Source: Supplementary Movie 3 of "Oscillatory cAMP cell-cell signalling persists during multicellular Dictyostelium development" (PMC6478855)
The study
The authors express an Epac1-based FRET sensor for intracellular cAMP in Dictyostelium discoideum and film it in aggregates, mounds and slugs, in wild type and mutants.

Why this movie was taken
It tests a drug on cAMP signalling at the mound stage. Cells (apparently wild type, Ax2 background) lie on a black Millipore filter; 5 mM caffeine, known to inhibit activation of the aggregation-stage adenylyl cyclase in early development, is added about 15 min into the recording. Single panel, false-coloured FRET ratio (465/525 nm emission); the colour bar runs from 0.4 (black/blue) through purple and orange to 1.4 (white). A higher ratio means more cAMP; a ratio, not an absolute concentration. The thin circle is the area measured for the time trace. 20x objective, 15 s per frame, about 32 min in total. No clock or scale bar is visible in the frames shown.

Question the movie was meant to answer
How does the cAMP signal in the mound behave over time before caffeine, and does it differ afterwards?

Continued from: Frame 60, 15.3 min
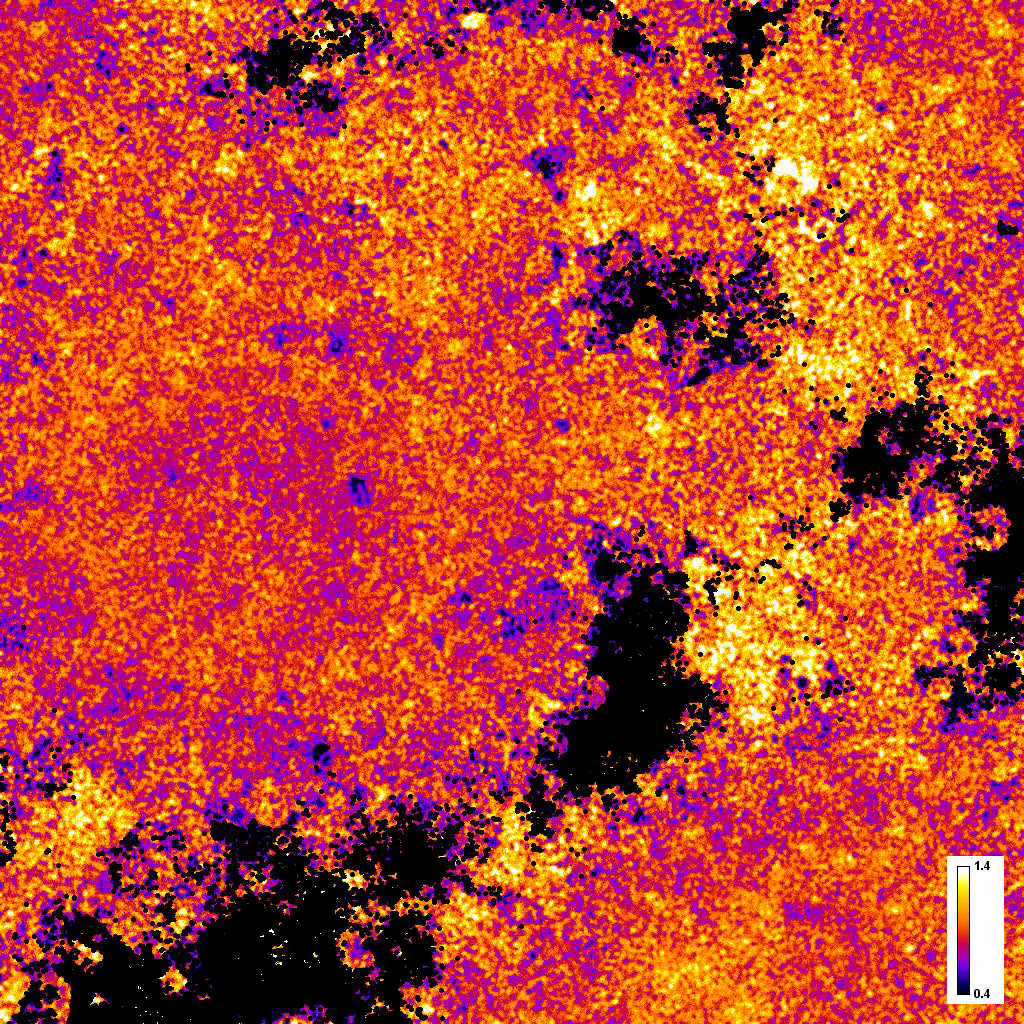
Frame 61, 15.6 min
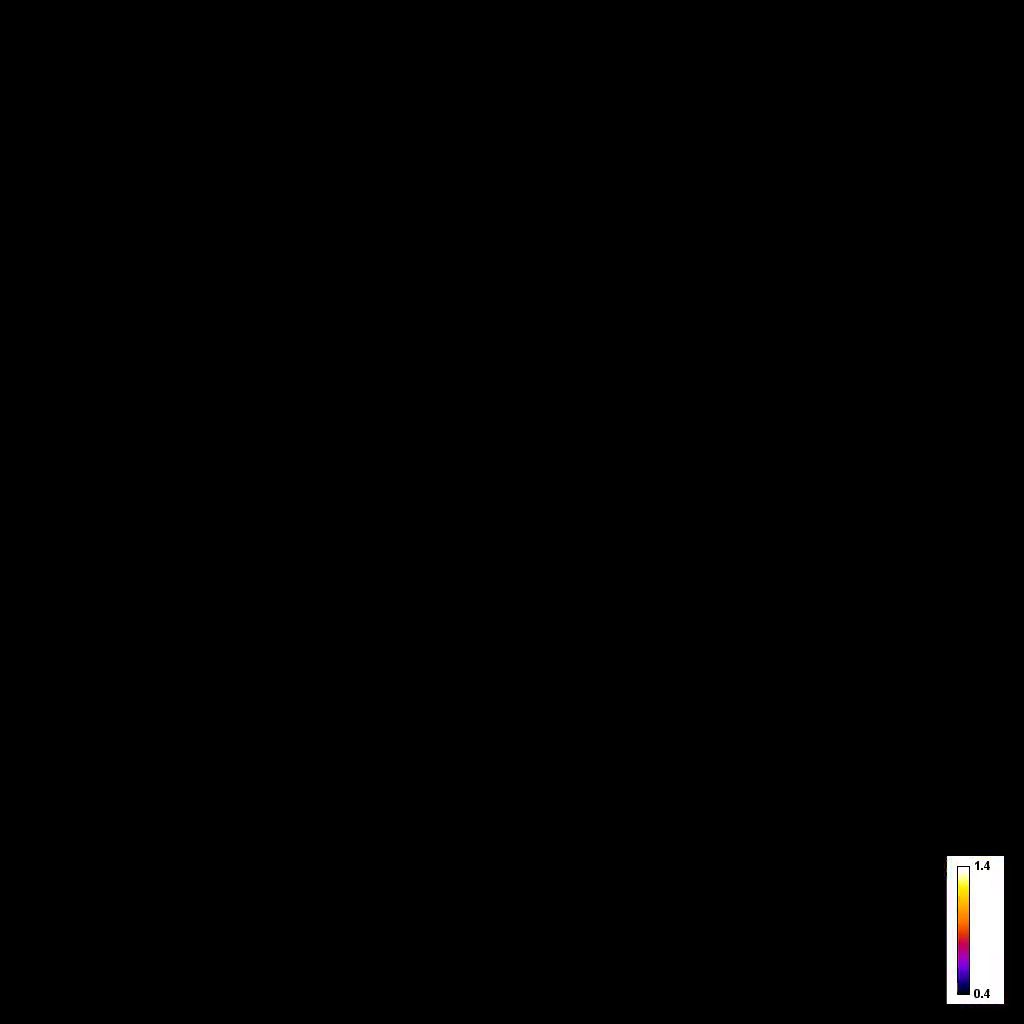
The mound's cAMP cannot be read at this moment: the sensor signal is missing from every cell mass at once, so this is a gap in the measurement, probably a blank frame while caffeine is added. It should not be taken as a collapse of cAMP. Cells with little cAMP would still fluoresce and give a low ratio, as the mound interior did between pulses, and a drug entering tissue would hardly silence all regions uniformly within about 15 s.

If this gap marks the addition, 15.3 min was still baseline, and the large mound met the drug in mid-cycle: its fourth pulse had left the centre and was crossing the outer interior. How far that wave still travelled is hidden.

When signal returns, the test is whether the centre fires again, which the recent three-to-four-minute rhythm would predict within a couple of minutes. The first minutes need caution, because added liquid could disturb focus or dilute extracellular cAMP independently of ACA inhibition.

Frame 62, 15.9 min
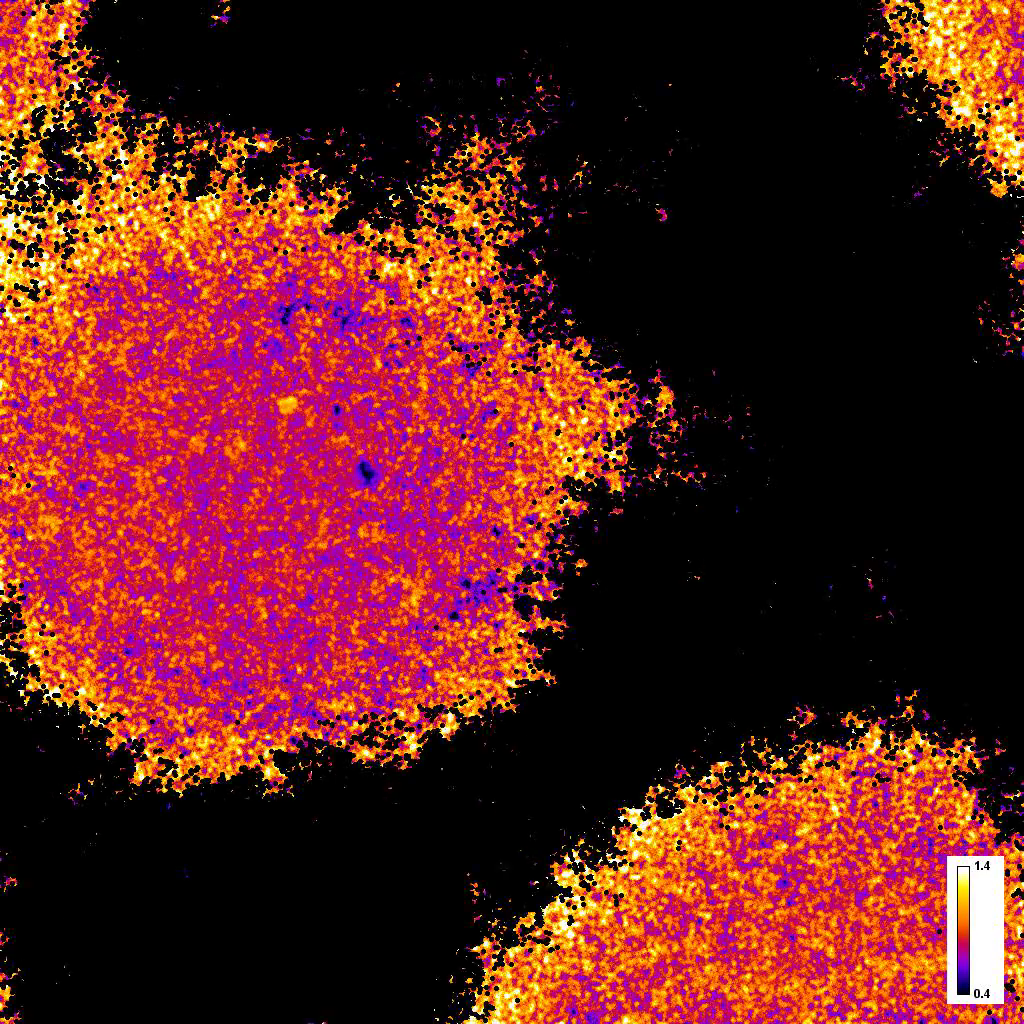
The mound's cells still hold a low-to-middle cytosolic cAMP level, so the blank moment was a measurement gap and not a collapse of signalling. The ring of raised cAMP that was crossing the large mound's outer interior just before the gap is no longer visible: cells in the upper interior have dropped to the level they show between pulses. They recovered after earlier pulses too, but somewhat more slowly than this. The fourth wave may have passed, or been cut short, or the change of focus may hide it; one frame cannot separate these. The neighbouring mound's interior remains somewhat higher, so the two still differ.

The thin tissue linking the large mound to the masses beyond is now mostly undetected, and the gaps are wide again. Cells could hardly withdraw that far in under a minute, so added liquid probably changed the focus and slightly shifted the specimen, or washed loose cells away. The high ratio at the thin margins is therefore weak evidence for raised cAMP. The thick interior must be followed past its three-to-four-minute cycle.

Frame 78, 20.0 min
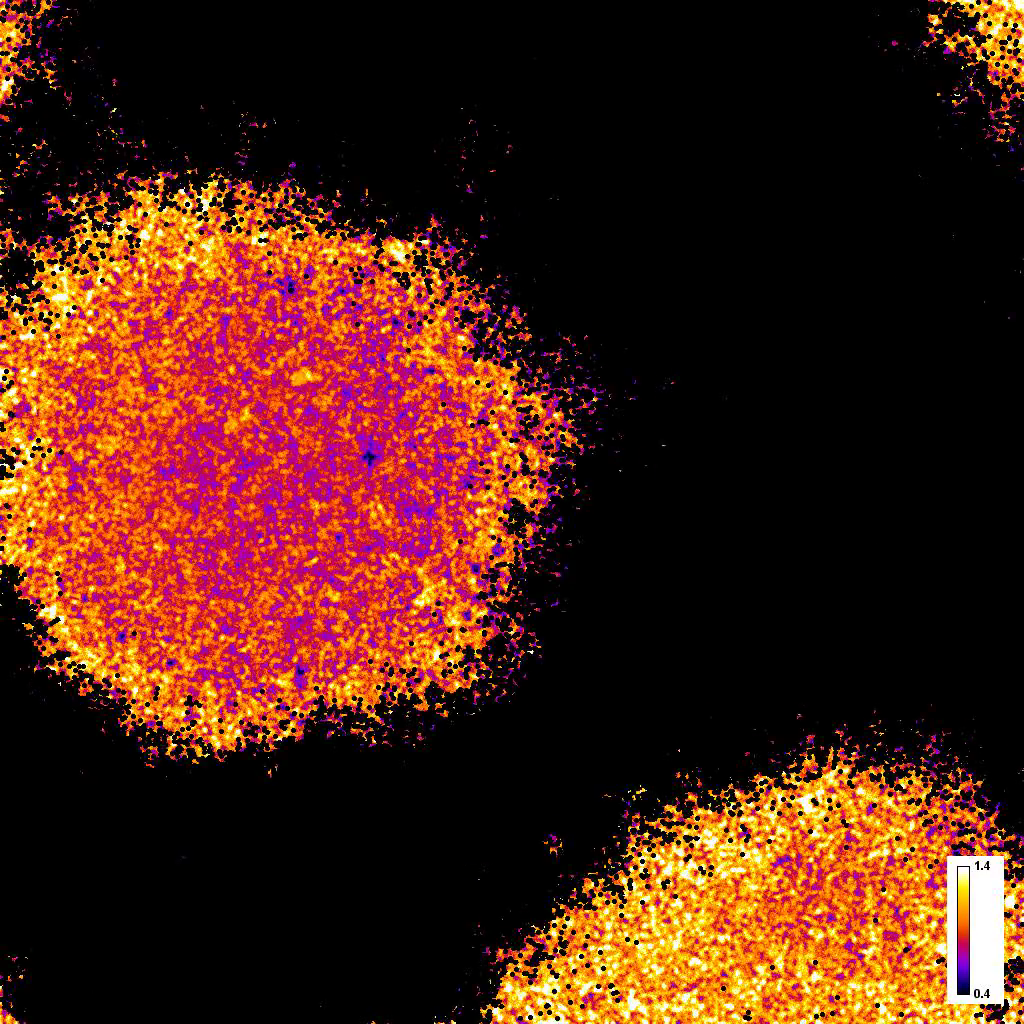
The large mound goes through more than a whole baseline cycle without a cAMP pulse. Cells at its centre, which rose and fell by about 0.06 to 0.12 in the first three pulses, rise briefly as signal returns and then stay within about 0.01 of a middling ratio, and no low centre opens behind a front. The fourth pulse, already on its way out before the gap, has no visible successor. Losing the waves after the presumed caffeine addition fits blocked receptor-driven ACA activation, although one missed cycle, after a disturbance, is not yet proof.

Cytosolic cAMP does not visibly collapse, however. The large mound's left and lower flanks rise as much as in a pulse, but slowly and without a front. The neighbouring mound climbs from about 0.90 to 1.05, stays high from about 17 to 19 min and is starting to fall by 20.0 min. Residual ACA activity, or another cyclase such as ACR, balanced against RegA could maintain a steady level; slowed breakdown is another possibility. But the detectable tissue has shrunk to rounder masses, mostly by 17.2 min, and the signal has become much grainier where the ratio rose. Focus or weaker signal therefore probably inflates these rises. The loss of rhythm is firmer evidence than the level.

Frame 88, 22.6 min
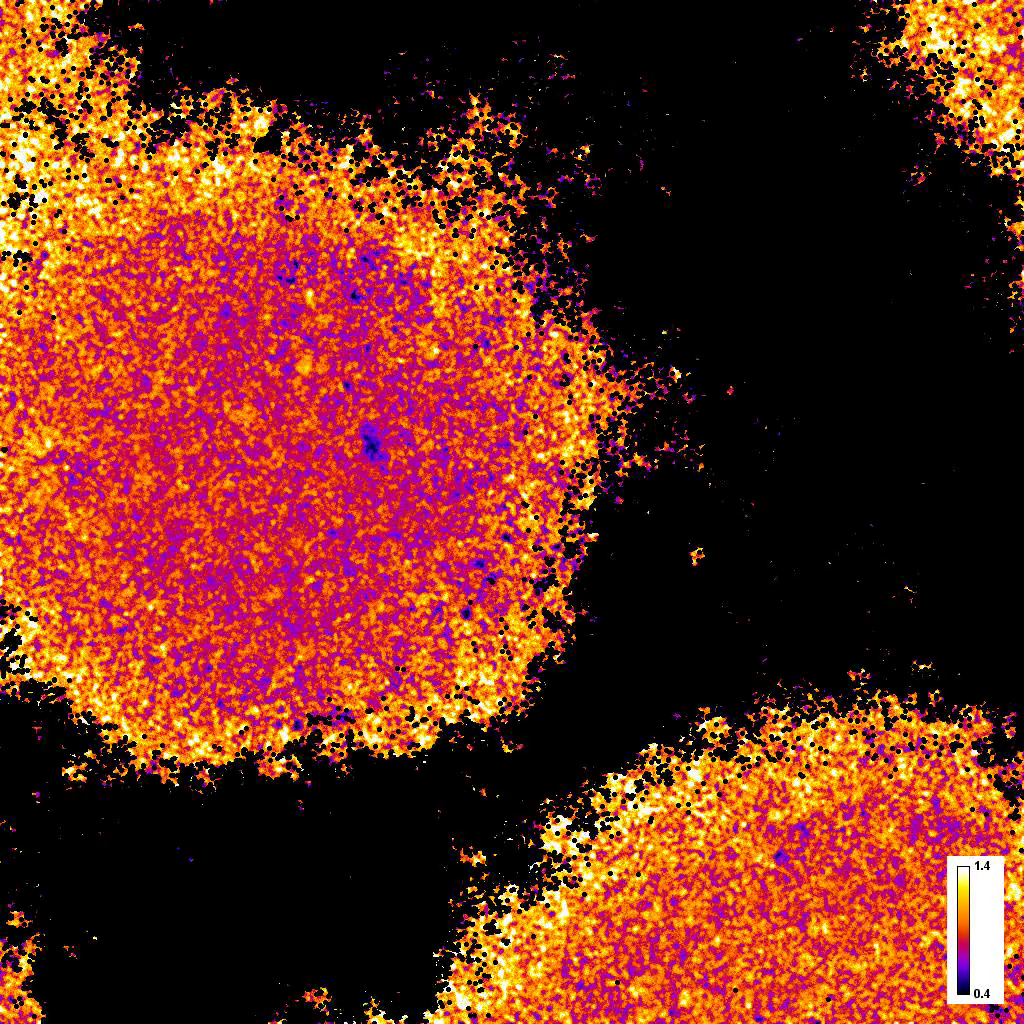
The large mound stays without cAMP pulses for a second cycle's worth of time. About seven minutes after the presumed caffeine addition, its interior cells still hold a middling cytosolic cAMP level, with no central rise and no recovery zone spreading outward. The left interior, which had drifted up, evens out with the rest. A second missed cycle makes a brief disturbance a less likely cause and strengthens the case that caffeine blocks receptor-driven ACA activation, leaving synthesis and RegA breakdown roughly balanced.

The neighbouring mound's ratio falls gradually and broadly by about 21.9 min to nearly the same level, without a clear travelling front. Its cAMP may be declining, but every mass becomes detectable farther out at the same time, probably too fast for crawling, and the graininess fades with the ratio, so the sensor is likely coming back into focus. The neighbour's high plateau was therefore probably largely weak-signal bias, and is poor evidence that caffeine raised cAMP.

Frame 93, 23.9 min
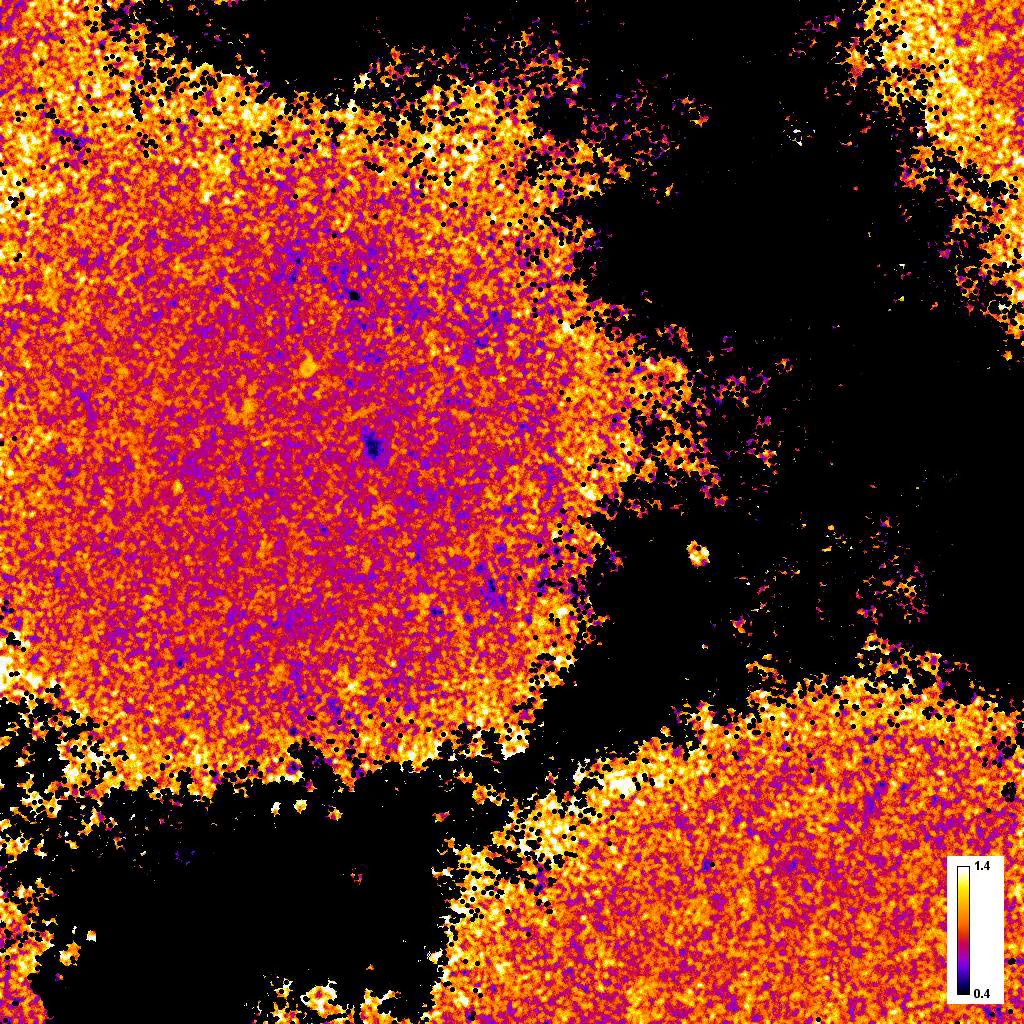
The large mound stays without a cAMP wave of baseline size, now about eight minutes, or at least two baseline cycles, after the presumed caffeine addition. Its interior cells keep nearly the same middling cytosolic level. This fits lasting inhibition of receptor-driven ACA activation, with residual synthesis and breakdown by RegA probably in balance. The neighbouring mound is not quite steady: its interior and the flank toward the large mound rise by about 0.02 to 0.04 and begin to fall again, peaking near 23.3 min. So small and isolated a rise could be a residual, damped response or a focus effect.

The margins change most. All the masses become detectable farther out, gradually and together, and thin tissue begins to reappear where the bridge lay. As this happens, the high-ratio rim moves outward with the edge on the large mound's right flank, while cells just behind it take on the interior's level. A cAMP wave would cross cells that were already visible, so this is better explained by returning focus and thin-edge bias, perhaps with some cell spreading. Small low and high spots inside the mound stay in place, which argues against a sideways shift of the specimen.

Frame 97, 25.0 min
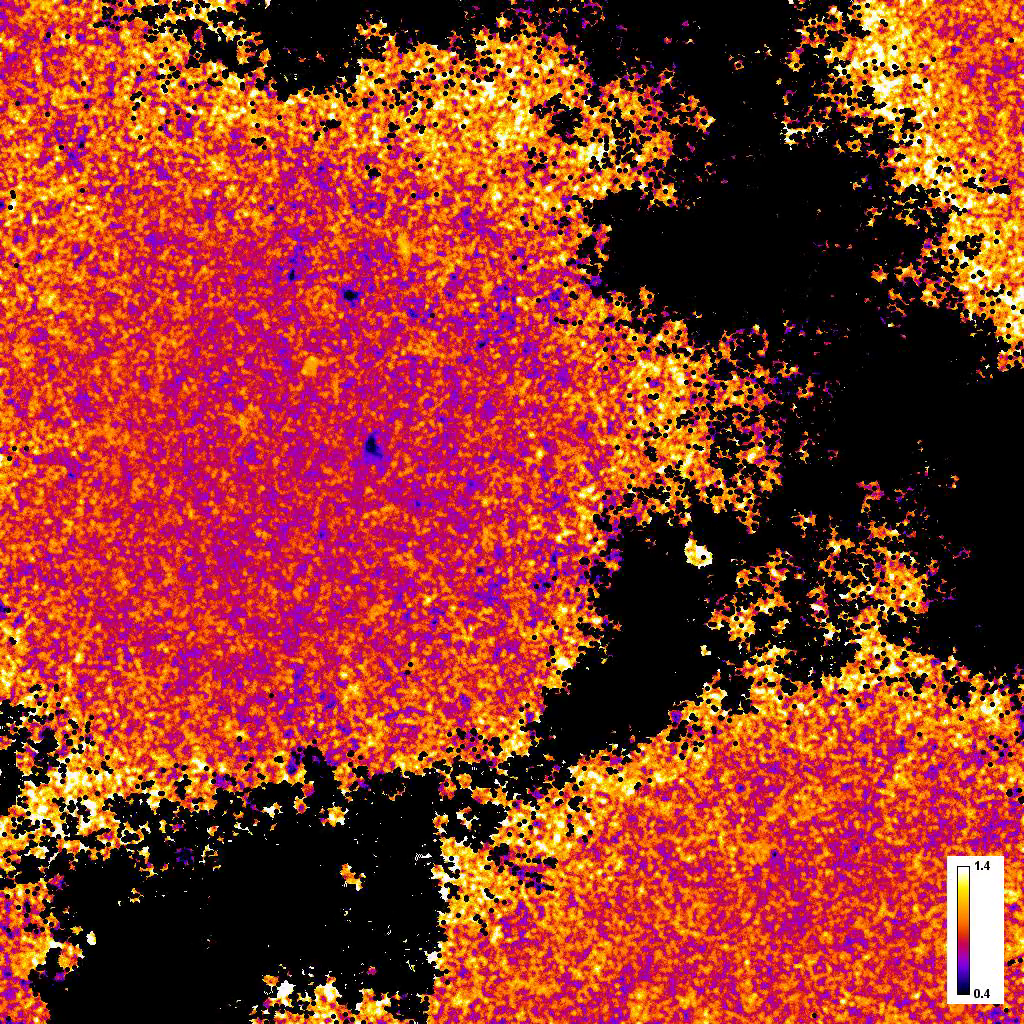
The large mound's cells keep a middling cytosolic cAMP level, with no clear wave, more than nine minutes and over two baseline cycles after the presumed caffeine addition. At most, central cells dip by about 0.01 to 0.02. The neighbouring mound comes down from its small rise, by about 0.05, to its lowest level since the gap. This still fits blocked receptor-driven ACA activation in the main, with synthesis and RegA breakdown near balance, though the movie cannot show which cyclase supplies the remaining cAMP.

Tissue on the large mound's right flank, in the upper lobes and on the far mass continues to become detectable together, and patches reappear above the neighbouring mound. On the right flank, newly detected cells first give scattered low-to-middle ratios, then high ones, while those behind settle toward the interior level. This sequence moves with the detection edge, so it is probably a weak-signal bias rather than an outgoing cAMP pulse. The gaps also shrank before caffeine, while the mound was pulsing, so their filling need not depend on the rhythm; it is probably too fast for crawling alone.

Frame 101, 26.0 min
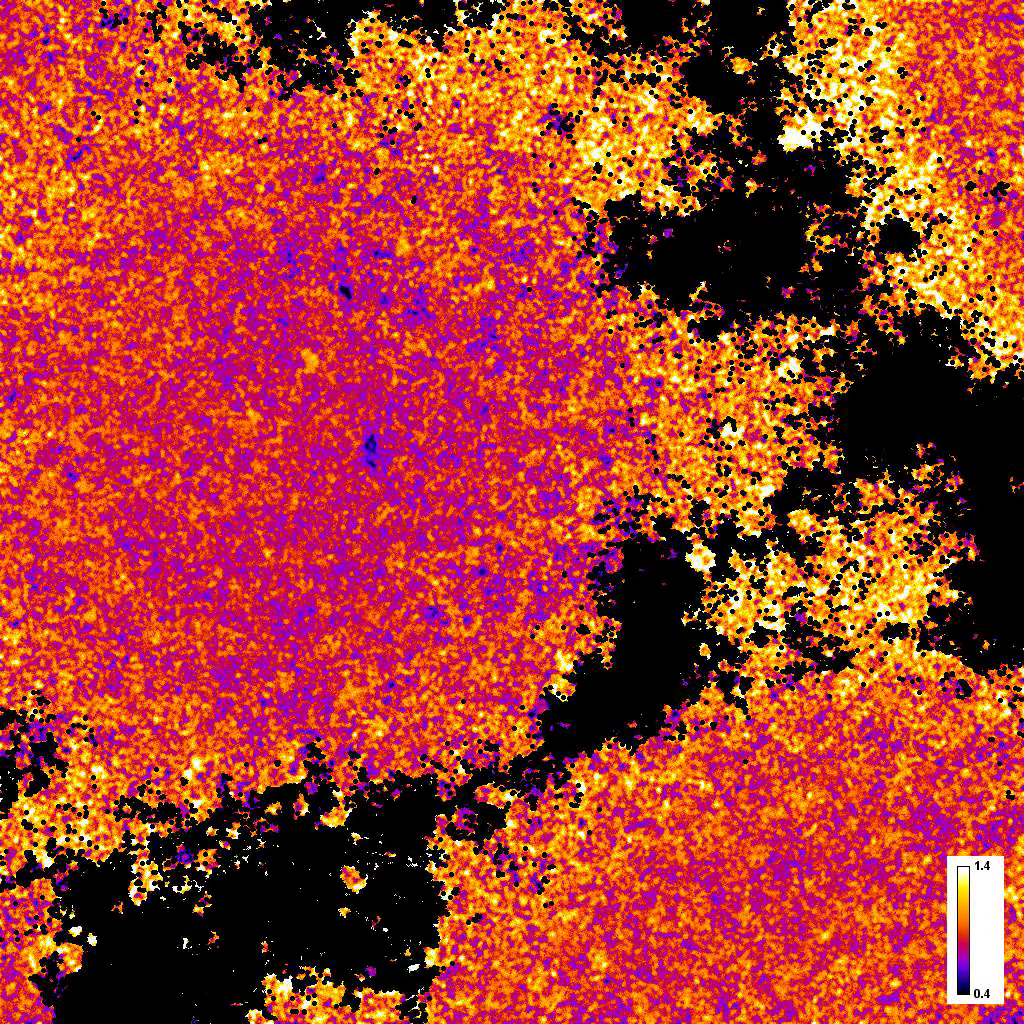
The large mound's cells still show no cAMP wave of baseline size more than ten minutes, about three baseline cycles, after the presumed caffeine addition. Slight changes do occur. The neighbouring mound rises again by about 0.03 to 0.05 within the minute, and cells at the large mound's centre turn up very faintly. Some receptor-driven synthesis may therefore remain under the drug: caffeine has been reported to lower the amplitude and frequency of cAMP signals (cited in PMC3488011). The focus is still changing, however, so steps this small are uncertain. Pixel noise also hides individual cells, so unsynchronised cells could still pulse and average to a steady level.

Thin tissue keeps filling in. The right-flank outgrowth now almost meets the patches above the neighbouring mound, and the gap between the upper lobes and the far mass closes from both sides. Simultaneous filling from separate masses fits returning focus better than a signal sent out by one mound, although some cell spreading could add to it. The high ratio again sits in newly detected tissue, while the flank behind it settles toward the interior's level.

